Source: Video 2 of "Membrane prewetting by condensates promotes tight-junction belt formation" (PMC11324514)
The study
The authors use MDCK-II cells (a dog kidney epithelial line) to study how the tight junction, the seal between neighbouring epithelial cells, is assembled. They follow the junctional scaffold protein ZO-1 and other junction and polarity proteins, including the apical polarity protein PATJ.

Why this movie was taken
To follow ZO-1 and PATJ together in the same living cells during a calcium switch. A confluent monolayer is kept in calcium-free medium for 18 h, which disrupts the junctions, then calcium is added back. The cells are otherwise wild type; both proteins are tagged at their own genes. Left panel: ZO-1 with mNeon (green). Middle: PATJ with mScarlet (magenta). Right: merge. The printed clock runs from 0 to 18 min over 19 frames, about 1 min apart; it is not stated whether 0 min is the moment of calcium addition. Printed scale bar 1 µm. The paper does not say what the bright magenta patch inside the cell is.

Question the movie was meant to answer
Where are ZO-1 and PATJ over time after the calcium switch, and how do their distributions compare?

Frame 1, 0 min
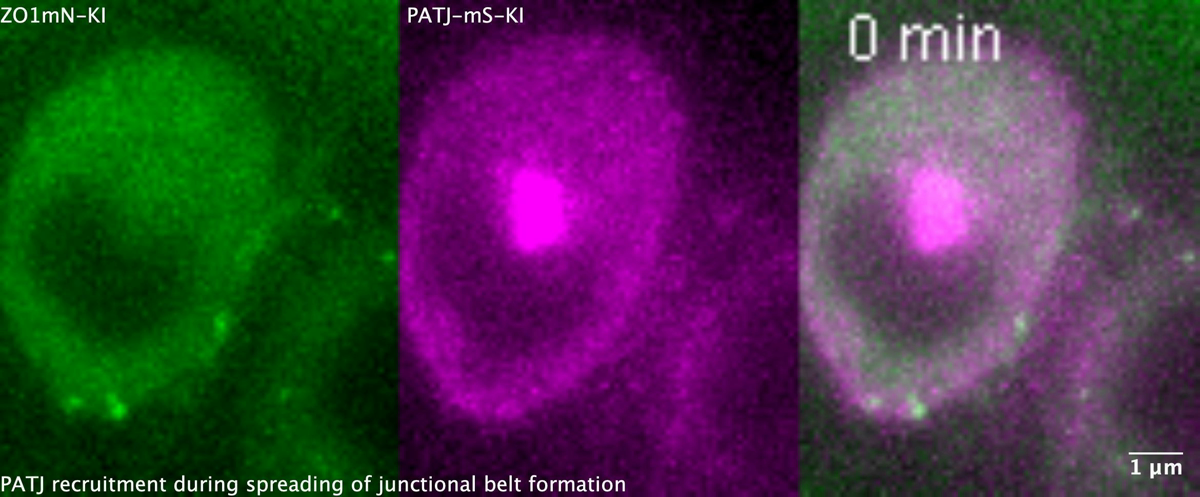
MDCK-II cells normally form a sealed epithelial sheet. E-cadherin, which needs extracellular calcium, holds neighbours together, and just apical to that adhesion the tight junction closes the gap between cells. ZO-1 is the scaffold beneath this seal, linking claudins and JAM-A to actin; in other work it condenses into membrane-attached assemblies that grow into a continuous belt. PATJ, a multi-PDZ protein of the Crumbs–PALS1 complex, marks the apical side and normally lies at or just above that belt. Restoring calcium lets cells rebuild the junction, so this movie can show whether the two proteins arrive together or in sequence.

At this point the central cell has no belt. It is rounded, as expected after losing adhesion, and much of its ZO-1 is dispersed through the cytoplasm, surrounding a dark region that is probably the nucleus. Only a few ZO-1 clusters sit at its edge, two or three at one end and one along the flank facing a neighbour; these could be early assembly sites or remnants of the old junction. PATJ is also diffuse, slightly stronger along parts of the rim, with no clear enrichment at the ZO-1 clusters. Its bright internal patch may be an internalised apical compartment, but this movie cannot identify it.

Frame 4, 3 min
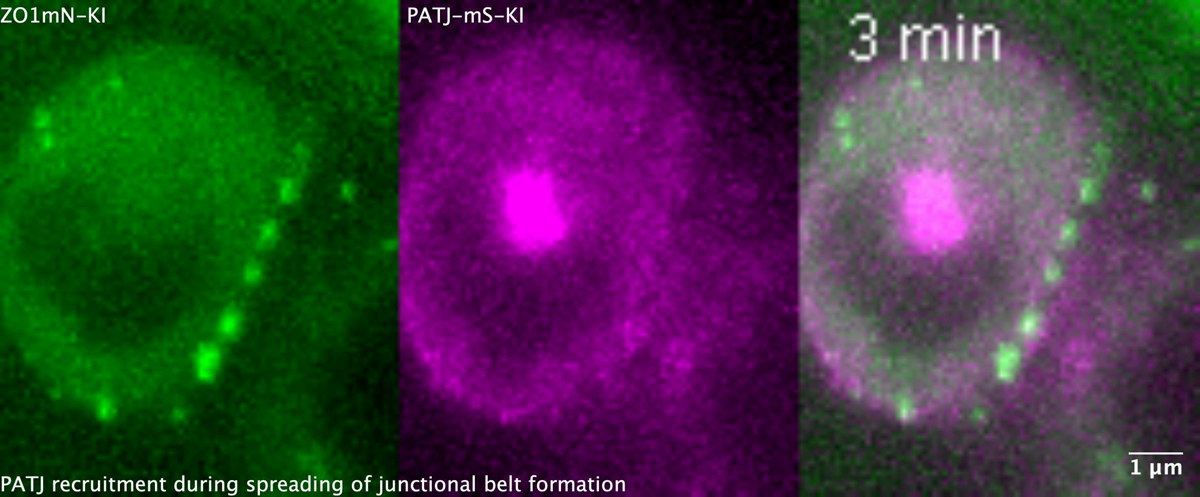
The cell is now assembling ZO-1 along the flank that faces a neighbour, as separate clusters rather than a continuous line. The lone flank cluster gains a partner by 1 min, fainter ones appear further along the contact by 2 min, and by 3 min five distinct clusters, just under 1 µm apart, form a row and have brightened. The original flank cluster therefore now looks more like an assembly site than a fading remnant. Because several clusters arise apart from the first, ZO-1 probably nucleates at multiple membrane sites, perhaps where renewed adhesion gathers its membrane partners, then grows by drawing on the large cytoplasmic pool. A slight focus shift could contribute, but progressive brightening in place favours growth. New clusters also appear at the opposite edge.

PATJ still looks mostly diffuse, with no line along the contact. Averaged over the five clusters, however, PATJ is slightly stronger at the clusters than in the gaps at 3 min, which it was not at 1 or 2 min. ZO-1 clustering therefore becomes visible first, and PATJ may begin to join within a minute or so, as weak spots rather than a line.

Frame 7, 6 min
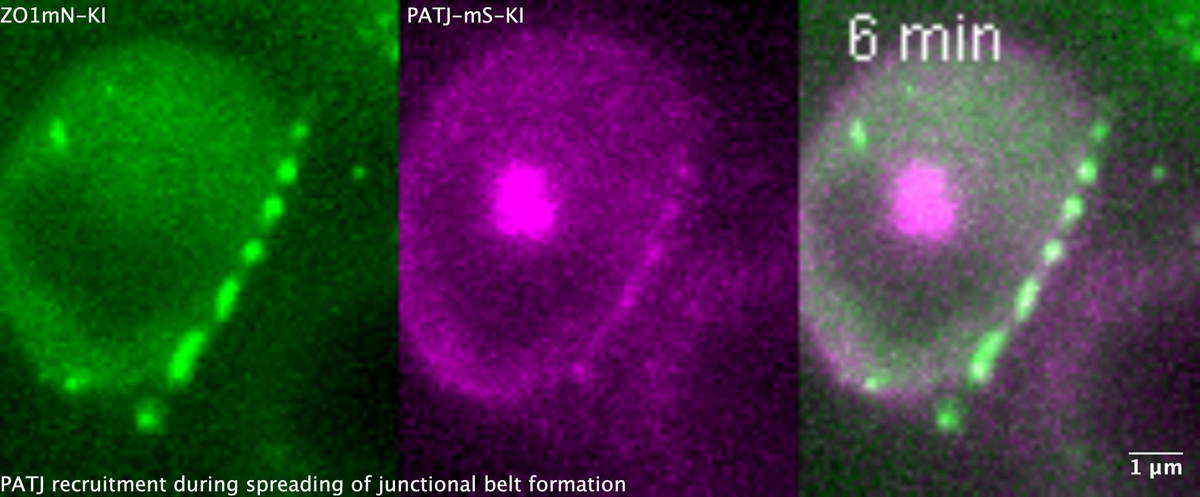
The ZO-1 clusters have moved from nucleating to spreading along the membrane, and PATJ is now plainly joining them. The two largest clusters stretch along the contact rather than swelling evenly, the biggest growing from about 0.7 to just over 1 µm. The original five keep their order without fusing, and a faint sixth sharpens at the far end of the row. Beyond the other end, a separate ZO-1 cluster that was barely visible at 3 min grows bright, still without clear PATJ. Lengthening in one direction suggests ZO-1 assemblies are wetting the contact membrane, probably guided by adhesion receptors or actin, while still drawing on the cytoplasmic pool.

PATJ strengthens from barely detectable spots at the clusters into a faint trace by 5 min and a thin line by 6 min, following the ZO-1 row. It is strongest on the clusters and near background in most gaps, so it is joining ZO-1 assemblies rather than bridging between them. PATJ has been reported to bind claudin-1 and ZO-3, so ZO-1 assemblies may create its docking sites; in mature epithelia, though, most PATJ lies too far from the tight junction for such binding, which might be transient (PMC9674336).

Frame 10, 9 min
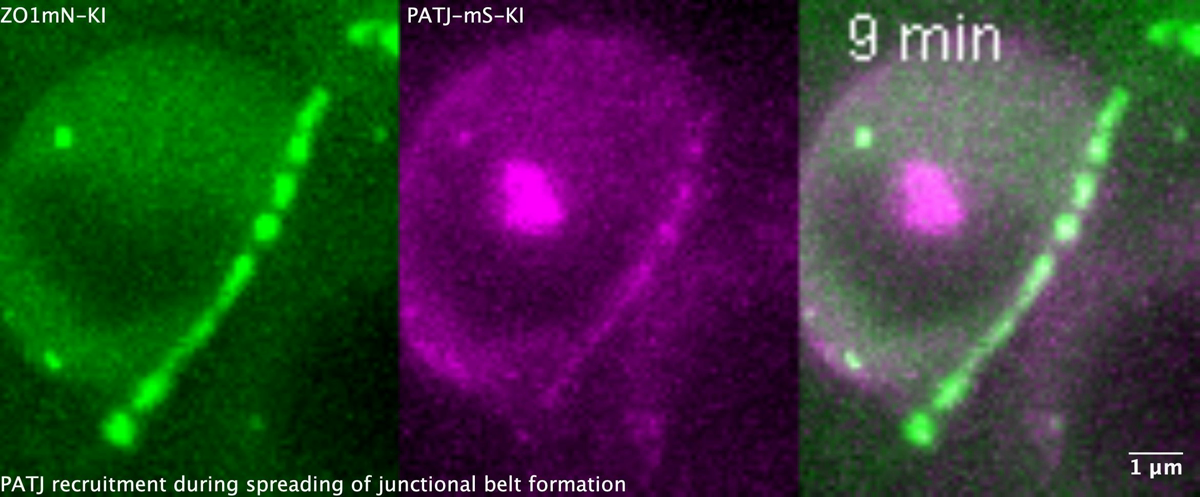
ZO-1 assemblies are now merging into the first continuous stretch of belt. The two largest clusters extended toward each other and touched by about 8 min. By 9 min they form one strand, thinner in the middle than at its ends, while the row further along is still beaded, though its outermost clusters are lengthening. The stretch spanned by these two clusters lengthened from about 2.5 to 3.6 µm, while the beaded half barely changed. Spreading and contact growth are therefore coupled here: ZO-1 may wet new membrane, or contact expansion may stretch the assemblies. The thin middle fits redistribution of existing ZO-1, but total ZO-1 along the contact still rises, so supply continues as well. Bright ZO-1 clusters also appear just beyond the beaded end of the contact, so assembly is not confined to this interface.

PATJ now forms a fine line along the strand but spots over the beads, so it follows local ZO-1 organisation. Faint PATJ also marks a ZO-1 cluster on the opposite side. The bright terminal cluster has little PATJ, so ZO-1 accumulation alone may not suffice for prompt recruitment.

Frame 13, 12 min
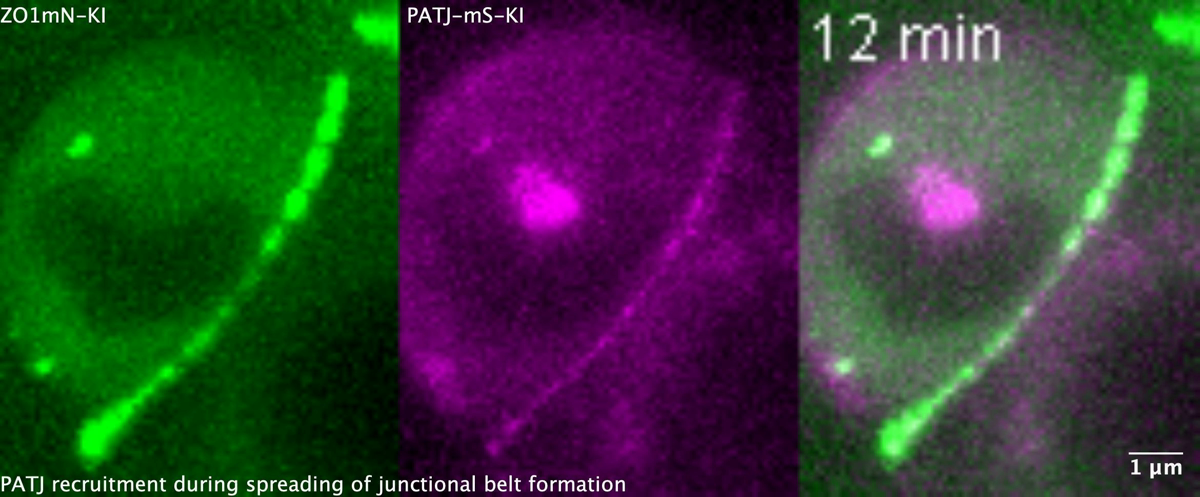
The contact is closing into a nearly continuous belt, in two different ways. In the beaded half, ZO-1 assemblies lengthen until the gaps between the outer ones almost vanish, with little change in the length of that half. The other half lengthens by roughly 1 µm more, and its ZO-1 strand becomes thin, uneven and dimmer in the middle. Its total ZO-1 signal rises only slightly meanwhile, which favours contact expansion stretching existing ZO-1 faster than the cytoplasmic pool replenishes it. The contact also bows toward the neighbour. The terminal cluster has merged with its adjoining segment into a tapered wedge.

PATJ now lines almost the whole contact and persists where ZO-1 is thinnest. It is strongest at the inner clusters of the beaded half and about half as strong along the thin stretch, a smaller range than ZO-1 shows. ZO-1 is still present in that stretch, so PATJ is not shown to cross ZO-1-free gaps. It follows the ZO-1 track but not its exact local amount, perhaps because its docking sites are limited or it also binds apical membrane partners. PATJ has also reached the terminal ZO-1 cluster, so its scarcity there was at least partly a delay.

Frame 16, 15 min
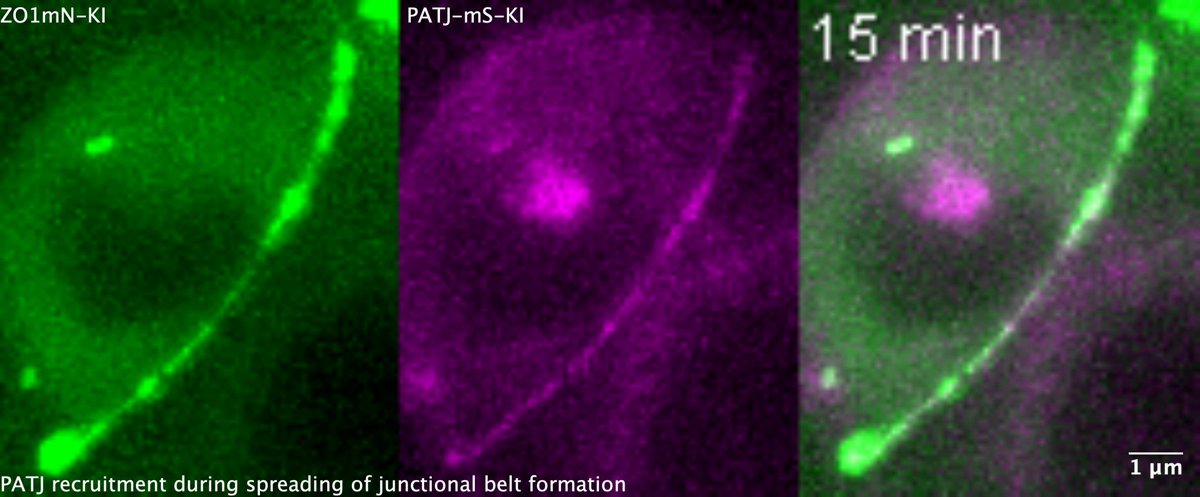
ZO-1 is consolidating into a continuous belt while the contact keeps growing, end to end by about 1.4 µm. In the formerly beaded half, the outer assemblies close their gaps to form an almost unbroken strand, and the two inner ones merge into a spindle-shaped node. That half now lengthens modestly too, so gap closure and extension are no longer confined to separate halves.

Continuous does not mean uniform: in the other half, ZO-1 thins to a fine thread, with a persistent node and a large terminal mass. Total ZO-1 along the contact no longer rises appreciably although the contact lengthens. Stretching without full replenishment still fits, though ZO-1 flowing toward the thick regions would look similar.

PATJ still runs along the whole contact and is strongest at the merged node, about twice its level along the thread, so it responds partly to local ZO-1. Yet it is scarce relative to ZO-1 in the terminal mass and relatively prominent along the thread, where ZO-1 is much weaker. PATJ probably favours the spread, membrane-bound belt, perhaps its apical edge, over bulk ZO-1. On the opposite side, one isolated ZO-1 cluster resolves into two touching puncta at 13 min and then looks like a short bar, but does not join a belt.

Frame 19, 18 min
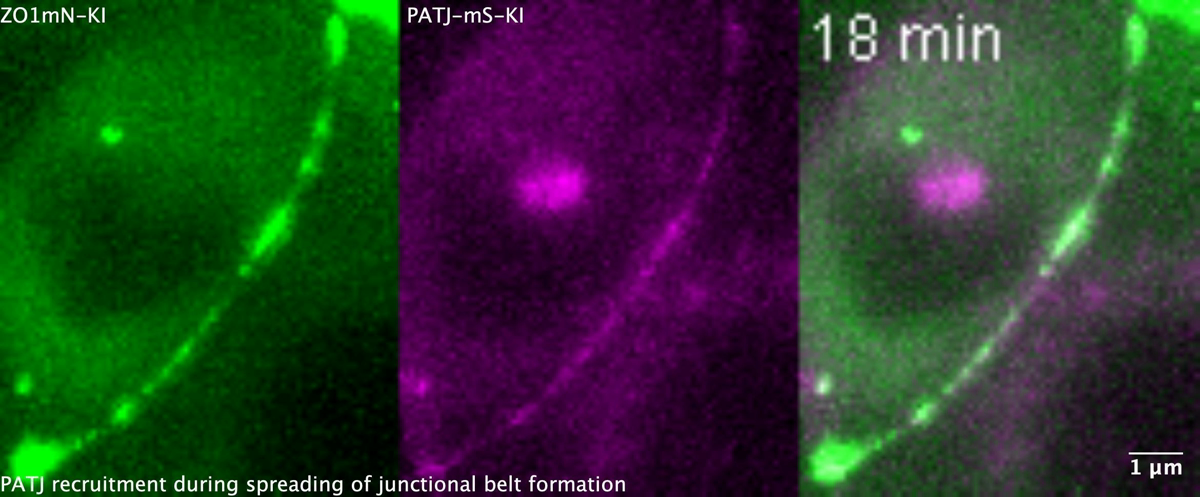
The contact is still expanding, and the stretch has moved to the formerly beaded half. This half lengthens from about 3 to nearly 4 µm, and its thick ZO-1 strand thins into separate swellings joined by fine, dim links. The other half barely changes in length. The near-unbroken strand at 15 min was therefore not a finished belt. Total ZO-1 along the contact does not grow and even falls somewhat over these minutes. Thinning has now accompanied extension in both halves, which supports stretching outpacing ZO-1 supply, although a focus change or bleaching could add to the dimming.

PATJ remains a fine line along most of the contact, clearest at the merged node and well kept along the thin thread, but faint in the newly stretched links. PATJ may thus be diluted there too. The isolated ZO-1 bar rounds up, so its earlier elongation was not stable spreading; its PATJ is weak and varies between frames, while another cluster on the opposite side carries PATJ clearly.

Overall, ZO-1 clusters came first, and PATJ accumulated on them as they spread; by the end they share a track but not the same distribution.

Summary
When calcium-dependent adhesion returns, epithelial cells rebuild the tight junction from dispersed parts. ZO-1 gathers beneath the contact membrane, organises the future belt, and is joined by the apical protein PATJ. At 0 min the cell was rounded, with both proteins largely diffuse and only a few ZO-1 clusters at its edge. By 3 min ZO-1 had formed a row of clusters facing the neighbour, with at most faint PATJ spots. The clusters lengthened along the contact by 6 min, when PATJ formed a thin line strongest on the clusters. Neighbouring assemblies merged from about 8 min, and the belt was nearly continuous by 12–15 min. Between 6 and 18 min the contact grew from roughly 6 to just over 10 µm. Total ZO-1 along it rose until about 12 min, then levelled off and fell somewhat by 18 min, while stretches thinned into threads between thicker nodes. ZO-1 supply or redistribution therefore probably lagged behind expansion. At 18 min the belt was still uneven, and the movie does not test whether it seals.

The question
The movie answers this partly: clearly for position, less firmly for timing. The first ZO-1 clusters of the row formed by 1–2 min without detectable PATJ. A weak PATJ excess at the clusters was measurable at 3 min, a trace was visible by 5 min and a line at 6 min, as the clusters spread. The lag is therefore short, perhaps one or two minutes for first arrival. PATJ tracked most of the contact by 12–15 min. The distributions overlap but differ: ZO-1 is concentrated in nodes and the terminal mass, whereas PATJ varies less, peaks at the merged node, and is prominent relative to ZO-1 along the thin thread (15 and 18 min). Weak early PATJ could be hidden by cytoplasmic signal, time zero relative to calcium is unstated, and one contact is shown. Sequence alone does not prove that ZO-1 recruits PATJ, and apical offset cannot be resolved here. In the study's companion recordings, wild-type cells form a ZO-1 network by about 30 min, whereas cells with PATJ lacking its L27 domain keep separate ZO-1 patches beyond an hour. This fits a role for PATJ in the spreading phase, when it accumulates here.

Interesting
The early ZO-1 clusters are fairly evenly spaced, about 0.8–1.0 µm at 3 min. Adhesion sites, actin, or competition for ZO-1 could set this spacing. I am moderately sure of the pattern but unsure of the cause; measure many contacts, image E-cadherin and actin, and vary ZO-1 level.

Junctional PATJ rises until about 15 min although PATJ signal falls steadily elsewhere, by about 40% in the cytoplasm and more over the neighbour. The internal patch also dims and shrinks, but this field-wide fall, probably bleaching with some focus change, means its dimming is not evidence that it supplies the belt. Confidence in any transfer is very low; photoconverting the patch and following its PATJ in z-stacks would test it.

An isolated ZO-1 cluster opposite the contact carried faint PATJ at 9–12 min, then a weaker, fluctuating signal. Stable PATJ retention may require a spread, adhesive contact, yet another compact cluster nearby kept its PATJ, which argues against a simple rule. Confidence is low, since the clusters move and PATJ is faint; track such clusters in 3D with an adhesion marker, and compare PATJ recovery after bleaching with that in the belt.

